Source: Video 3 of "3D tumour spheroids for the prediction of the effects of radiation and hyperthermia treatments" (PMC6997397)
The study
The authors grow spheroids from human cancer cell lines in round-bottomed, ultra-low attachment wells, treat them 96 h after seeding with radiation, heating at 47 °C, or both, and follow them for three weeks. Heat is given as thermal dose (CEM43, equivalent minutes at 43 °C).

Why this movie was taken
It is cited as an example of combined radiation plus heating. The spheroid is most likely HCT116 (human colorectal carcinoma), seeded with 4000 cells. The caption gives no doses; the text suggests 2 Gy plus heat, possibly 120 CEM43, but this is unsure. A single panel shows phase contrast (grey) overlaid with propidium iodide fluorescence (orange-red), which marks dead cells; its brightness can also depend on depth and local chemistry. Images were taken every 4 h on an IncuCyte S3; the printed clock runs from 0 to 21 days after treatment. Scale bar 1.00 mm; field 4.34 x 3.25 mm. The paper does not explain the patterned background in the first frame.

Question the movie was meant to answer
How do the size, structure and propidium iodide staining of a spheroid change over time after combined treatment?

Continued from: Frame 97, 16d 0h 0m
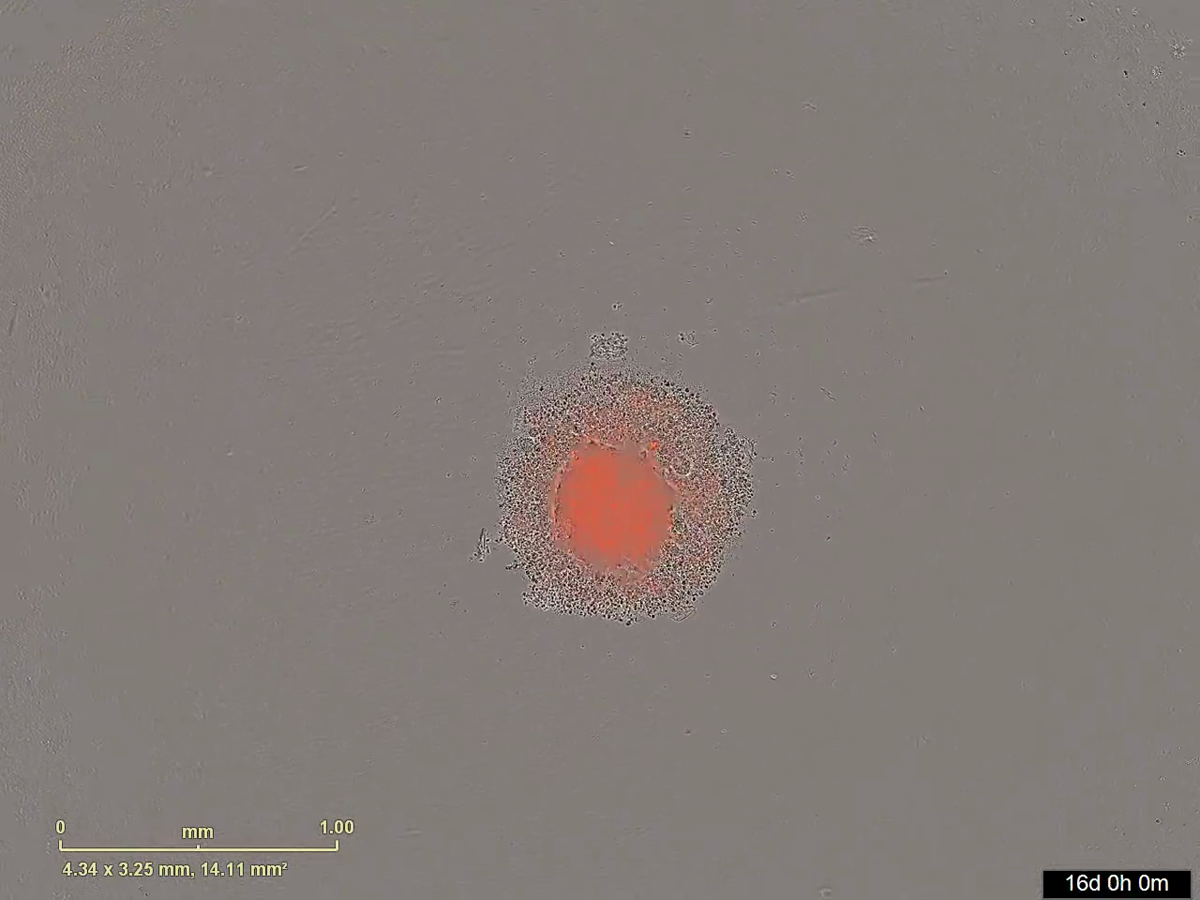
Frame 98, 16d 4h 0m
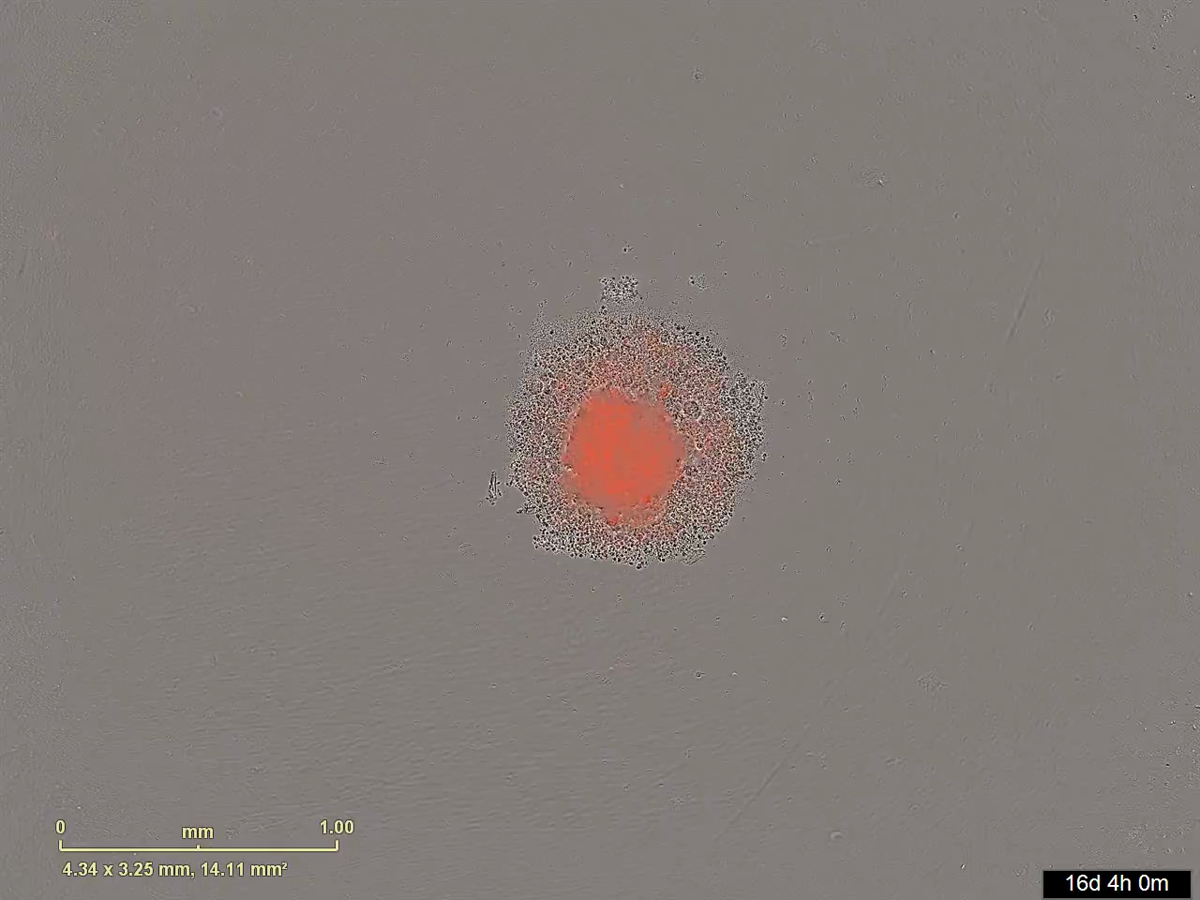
The spheroid shows no measurable shedding or regrowth over these four hours: its dead core stays near 0.44 mm and its outline near 0.9 mm. The core does lie about 0.025 mm further from the detached clump within its collar, so it is probably only loosely held and was jolted or slipped. Its edge looks slightly more angular, with a duller shoulder facing the rounded body, and a few stained spots stand out more sharply on the side away from the clump. Local thinning and loosened dead cells could explain these, but a small focus change is just as likely, so I would not count either as new death.

The rounded body stays about 0.08 mm across and keeps its place in the collar. Its interior now looks more granular, which slightly disfavours an empty fluid space, though overlying debris could give the same texture, and it shows no growth.

The whole mass shifts by about 0.2 mm together with debris on the well floor, so the plate or field moved. The collar, clump and elongated fragment keep their arrangement, still consistent with weak residual contacts or sticky debris.

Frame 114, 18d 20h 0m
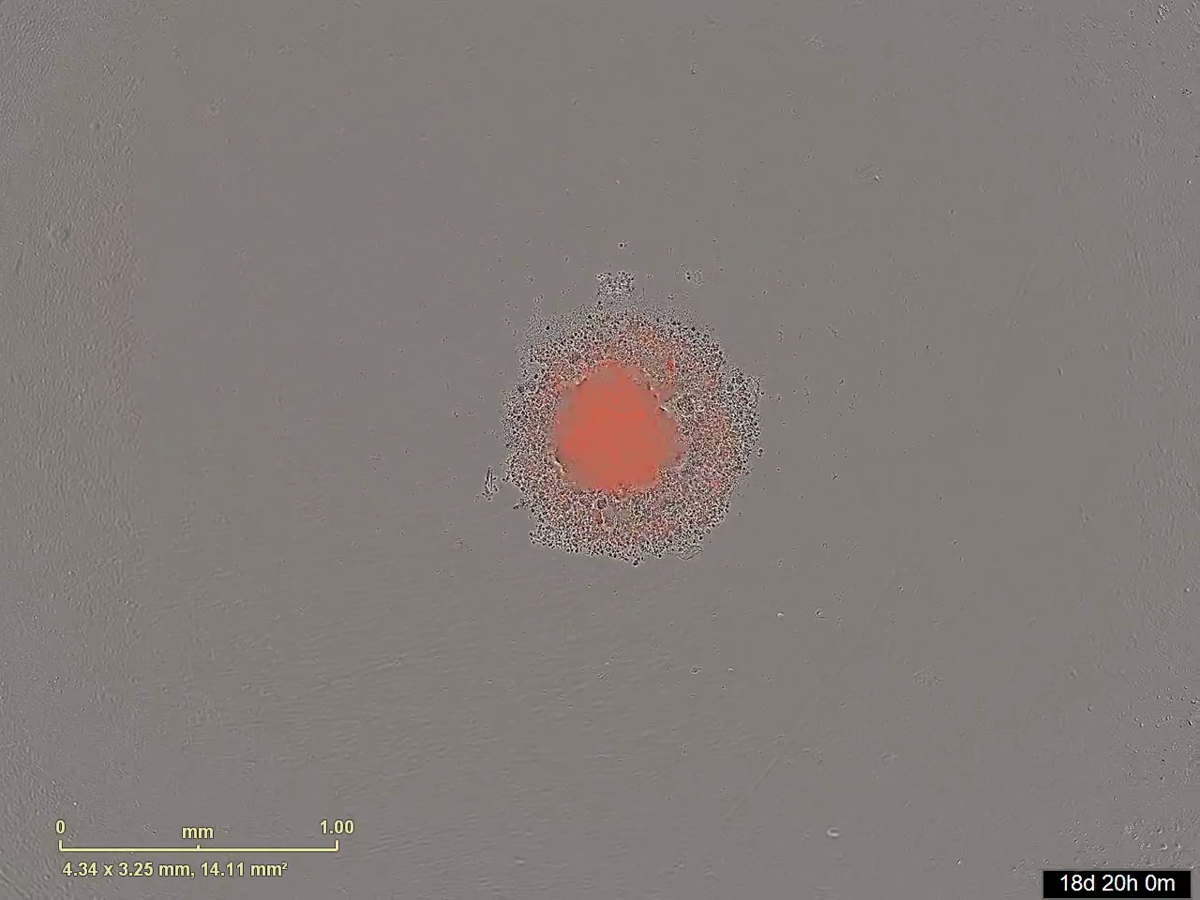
The dead core is moving within its collar more than it is shrinking. The densely stained mass ends roughly 0.06 to 0.07 mm closer to the detached clump relative to the outline. It slides that way by 16 d 16 h, slips part of the way back between 18 d and 18 d 12 h, then shifts toward the clump again by 18 d 16 h to 20 h. Its far edge retreats as its near edge advances, and the movement reverses, favouring passive displacement over new death ahead of it. Residual contacts probably hold the core together while loosened surroundings let it slip or settle; fluid disturbance could help.

The core becomes pear-shaped, its narrower end toward the clump, and stays near 0.45 mm, so it shows no clear net loss. Its duller, more even propidium iodide fits continuing DNA breakdown or flattening.

The rounded body darkens and becomes clearly granular inside, and it keeps its place and a diameter near 0.08 mm. Its bright outline weakens during the second shift, yet the granular disc is still there at 18 d 20 h. That makes an empty fluid space unlikely; a swollen remnant, a clump of dead cells or a small cluster that is not clearly growing all remain possible. Granular bodies fill the vacated side, but the outline stays near 0.9 mm, so regrowth remains unsupported.

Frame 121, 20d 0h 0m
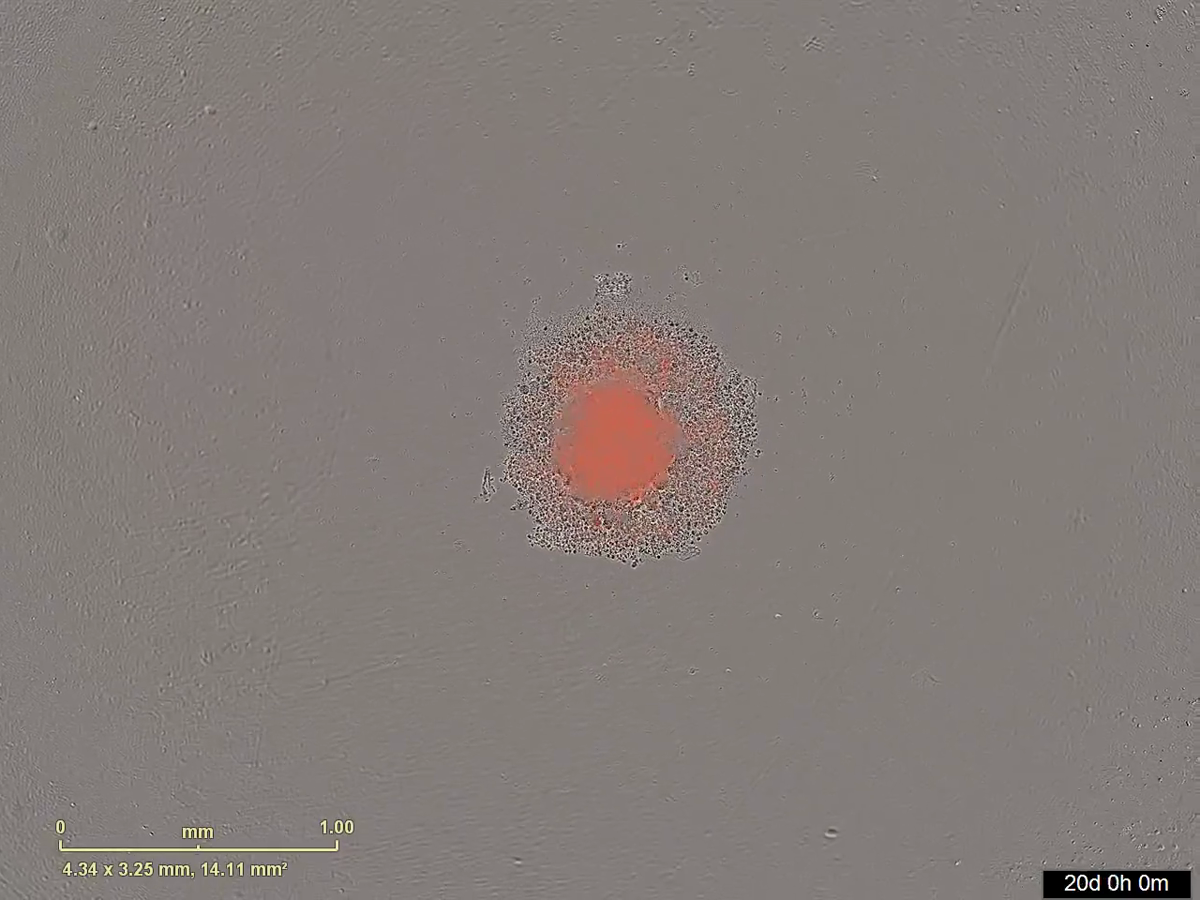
The spheroid's dead core changes shape at its narrow end, the one pointing toward the detached clump, with little net loss. That end dulls and frays through 19 d, and by 20 d its dense edge has drawn back by roughly 0.03 to 0.05 mm, leaving a blunter end. The opposite edge advances by about 0.02 mm, so the core slipping back explains part of this retreat and thinning or loosening of the end explains the rest. The densely stained area is almost unchanged, near 0.44 mm across. Propidium iodide speckle lies in the vacated zone, which suggests that some dead cells loosened into the thinner collar.

The rounded body keeps its place and shows a clear closed outline beside the core at 19 d 4 h to 8 h, about 0.08 to 0.09 mm across, while a separate stained projection of the core appears close to it. Its outline breaks by 19 d 12 h, and it is no longer distinct from 19 d 16 h. It may have fallen apart, been overlain by debris or merged with the core's edge. It has shown no clear enlargement, so it does not demonstrate regrowth, but its long persistence and granular interior leave a small surviving cluster possible. The outline stays near 0.9 mm.

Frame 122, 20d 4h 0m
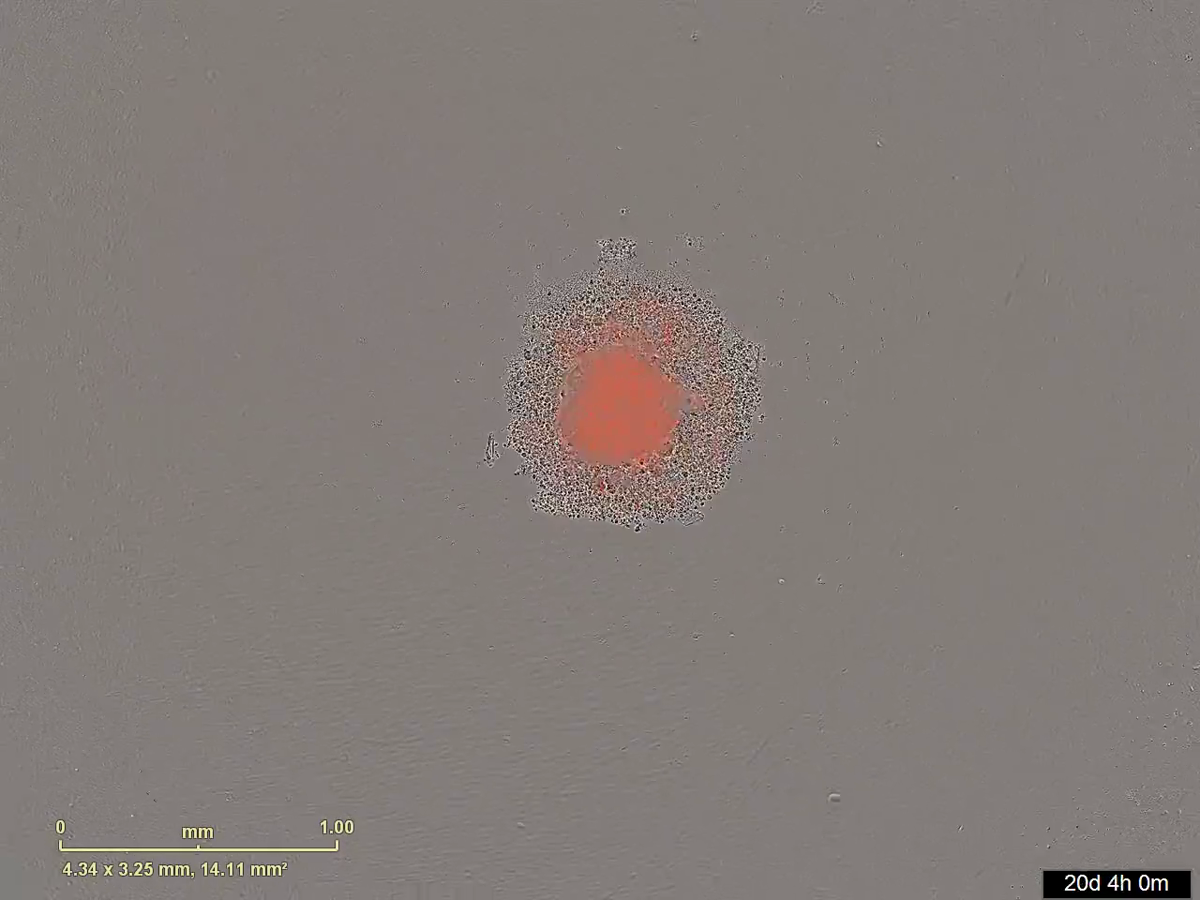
The spheroid neither sheds measurably more of its dead core nor regrows over these four hours: the densely stained mass stays near 0.44 mm and the outline near 0.9 mm. The frayed end toward the detached clump holds its new position, and propidium iodide speckle still occupies the zone it vacated, so the small retreat seen by 20 d has not reversed.

On the side opposite the elongated fragment, a small stained knob with a darker spot stands out beside the core. It lies near where the rounded body was but is probably not its remnant, because a similar stained projection of the core was already present there while the body still had its outline. It is more likely a group of dead cells still attached to the core and working loose, made clearer by focus.

The whole mass and the debris on the well floor shift together by about 0.13 mm, so the plate or field moved. The collar again keeps its notches, consistent with residual adhesion or sticky debris.

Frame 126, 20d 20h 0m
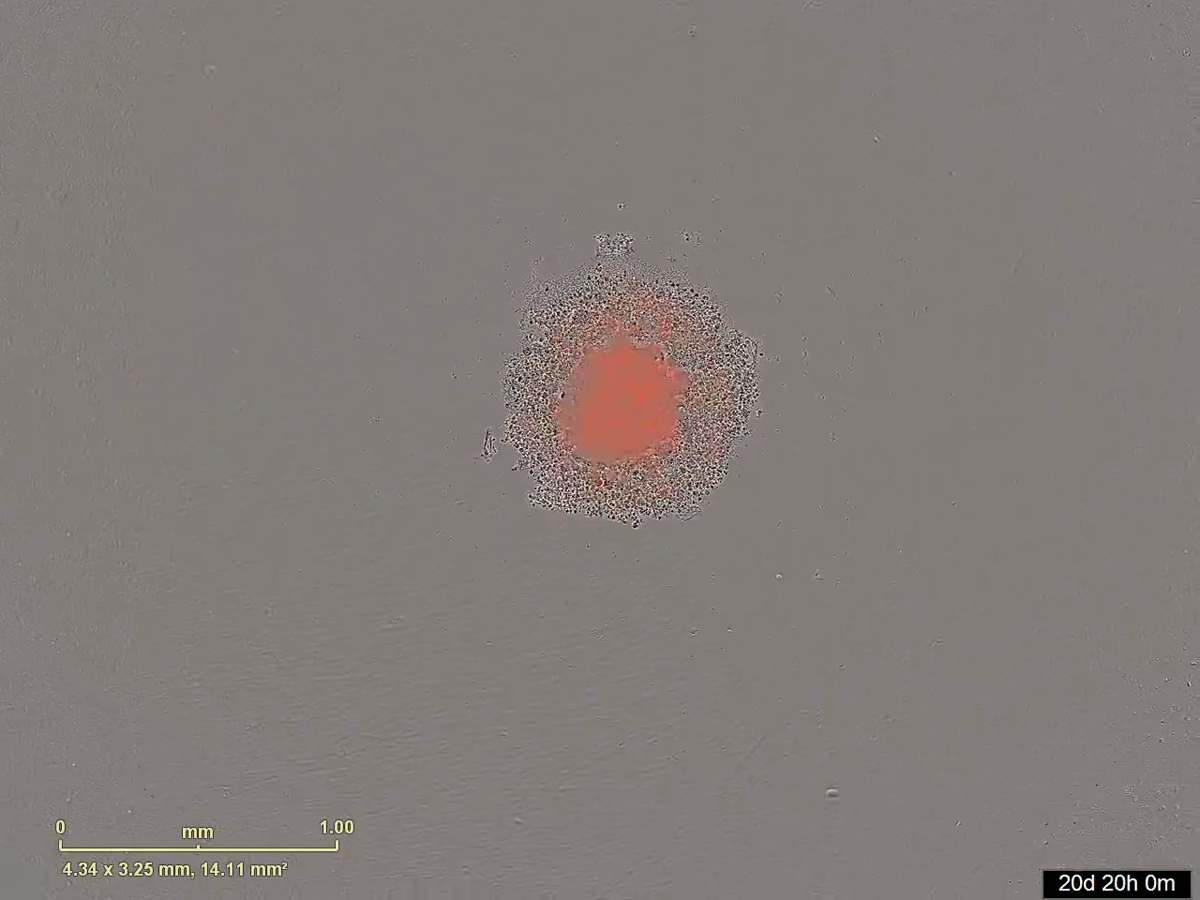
The spheroid's dead core is rearranging and loosening at its edges rather than shrinking overall. The stained knob on the side opposite the elongated fragment persists as a short spur until about 20 d 12 h, then appears as a blunt shoulder against the core. It is probably a group of dead cells still attached there; slight slumping toward that side or a change of focus could hide the gap between them.

On the flank facing the elongated fragment, the densely stained edge frays slightly into propidium iodide speckle, and a small dark body becomes distinct there by 20 d 16 h. This fits loosening, though part of the change may be core displacement. The dark body could be debris, a shrunken dead cell or a small gap.

The core, now more angular, stays near 0.44 mm and the outline near 0.9 mm with its notches intact. Regrowth remains unsupported almost three weeks after treatment, although staining and outline cannot exclude a few dormant survivors.

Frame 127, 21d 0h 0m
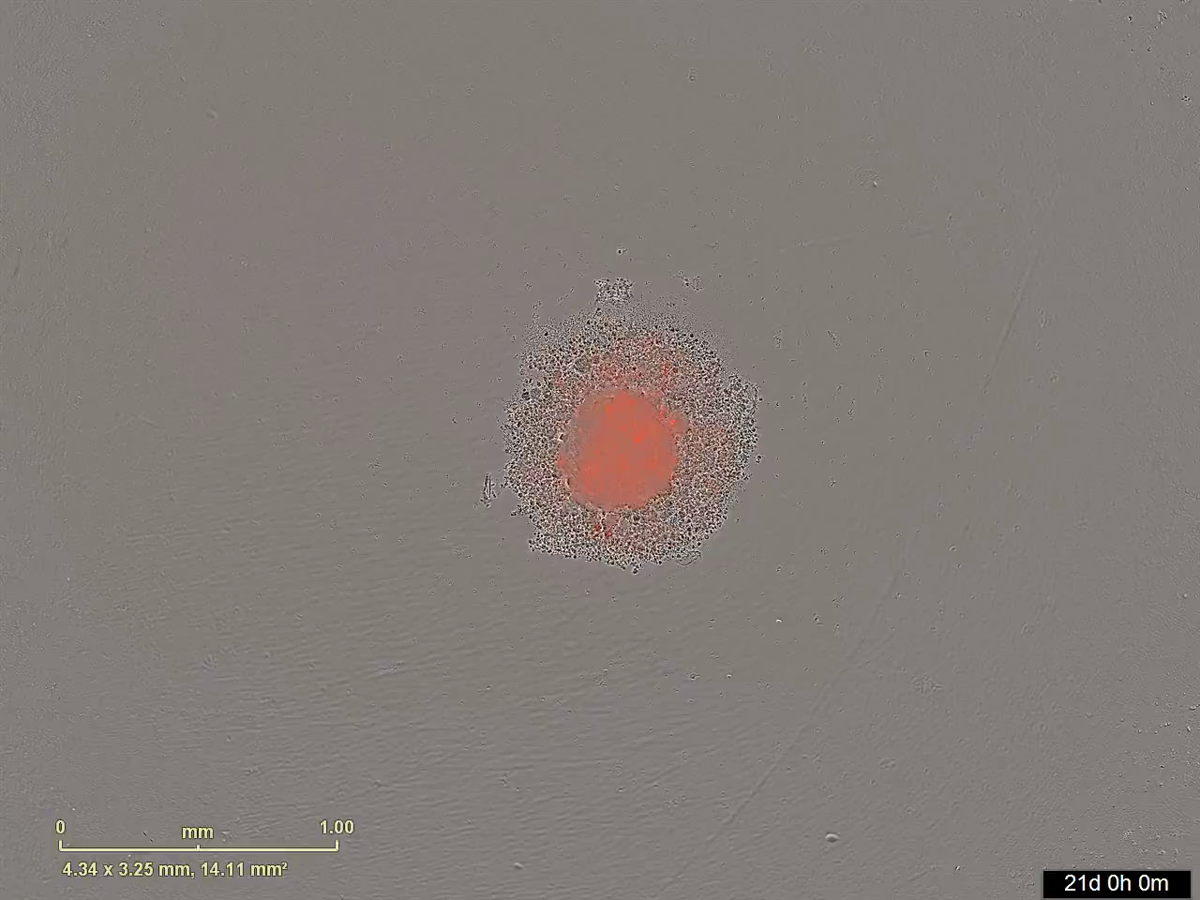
The spheroid ends the three weeks as a compact dead core inside a loose collar, with no visible regrowth. Over these last four hours the core stays near 0.44 mm and the outline near 0.9 mm. The core's edge looks smoother, but sharper focus could produce much of this. The shoulder opposite the elongated fragment shows as a partly separate knob, so those cells have not truly fused with the core. The spheroid, detached clump and floor debris all shift together by about 0.16 mm, so the plate or field moved.

Across the movie, propidium iodide spread through the mass and peaked near 3 d. Its dense zone then shrank from about 0.65 to 0.44 mm, and total signal fell by about 60%, while the collar widened early and stalled. Because the collar did not gain the stain that the core lost, this fits widespread death followed by DNA breakdown or dye loss as well as slow loosening. Another spheroid filmed in this study reached about 1.4 mm, which shows what effective repopulation would look like. Dormant survivors cannot be excluded, and without spheroids known to have received each treatment alone, this movie cannot separate heat from radiation.

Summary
A tumour spheroid holds together through cell–cell adhesion and can regrow only if some cells keep dividing, usually at its oxygen-rich edge. Here it lost membrane integrity, then cohesion. At 0 h propidium iodide signal was weak. Staining filled the interior by 12 h, the dense zone spanned about 0.65 mm from 1 d 16 h, and total signal peaked near 3 d, probably mainly through heat injury, with radiation deaths possibly adding later. The surface meanwhile loosened into a collar of rounded, weakly stained bodies, widening the outline from about 0.65 to 0.8 mm, then to 0.9 mm by 4 d 8 h. It then stalled.

The stained core shrank unevenly to about 0.54 mm at 8 d and 0.44 mm at 16 d. Total propidium iodide fell by about 60% from its peak to 21 d, and collar staining fell too. Dead cells loosening outward would only move stain, so DNA breakdown or dye loss must also contribute. After 16 d the core mostly slid within its collar, frayed and dulled, ending near 0.44 mm with no visible regrowth.

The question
The movie answers this clearly for outline and structure, but only partly for death. The outline widened during the first four days (4 h, 1 d 16 h, 4 d 8 h), then stayed near 0.9 mm (8 d, 16 d 4 h, 21 d). A fairly compact ball became a dense core inside a granular collar. Propidium iodide spread and brightened until about 3 d, then its dense zone contracted and dulled (8 d to 21 d). Wider outline therefore did not mean growth, nor less staining recovery. Another spheroid of the study, whose treatment is not given here, makes the contrast: it hardly widened in the first day, then grew to about 1.4 mm by 10 d, also with a granular rim. Rim texture alone thus says little; sustained expansion is the sign of regrowth. Dye penetration, depth, DNA loss and possible bleaching prevent counting dead cells, and without singly treated spheroids of known dose the two treatments cannot be separated.

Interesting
1. The collar stays weakly stained and granular for over two weeks without expanding, and its staining declines rather than rising as the core shrinks. It may contain DNA-poor remnants, dormant survivors or both. I favour mostly remnants, with moderate confidence. Calcein-AM, Hoechst and EdU on dissociated collar, plus replating for colonies, would test this.

2. The collar's notches and the nearby clump's spacing largely persist from 8 d to 21 d despite repeated plate or field shifts, while the core slides back and forth within the collar without scattering. Matrix, released DNA or heat-aggregated protein could glue dead material together, perhaps to the low-attachment floor. The persistence is clear; the cause is a guess. DNase or collagenase with gentle agitation, and matrix staining, would discriminate.

3. A rounded, granular, mostly unstained body 0.07 to 0.09 mm across keeps its place beside the core from 14 d 12 h to 19 d 8 h, then is lost at the core's edge. Similar bodies in the spheroid that regrew enlarged, one from about 0.12 to 0.21 mm between 10 d and 16 d, as small growing clusters would. Here no clear enlargement follows, so it may be a stalled surviving cluster, a clump of dead cells or a swollen remnant; a fluid space is less likely. Confidence is low. Confocal z-stacks with membrane, nuclear and viability dyes, or picking and replating it, would identify it.

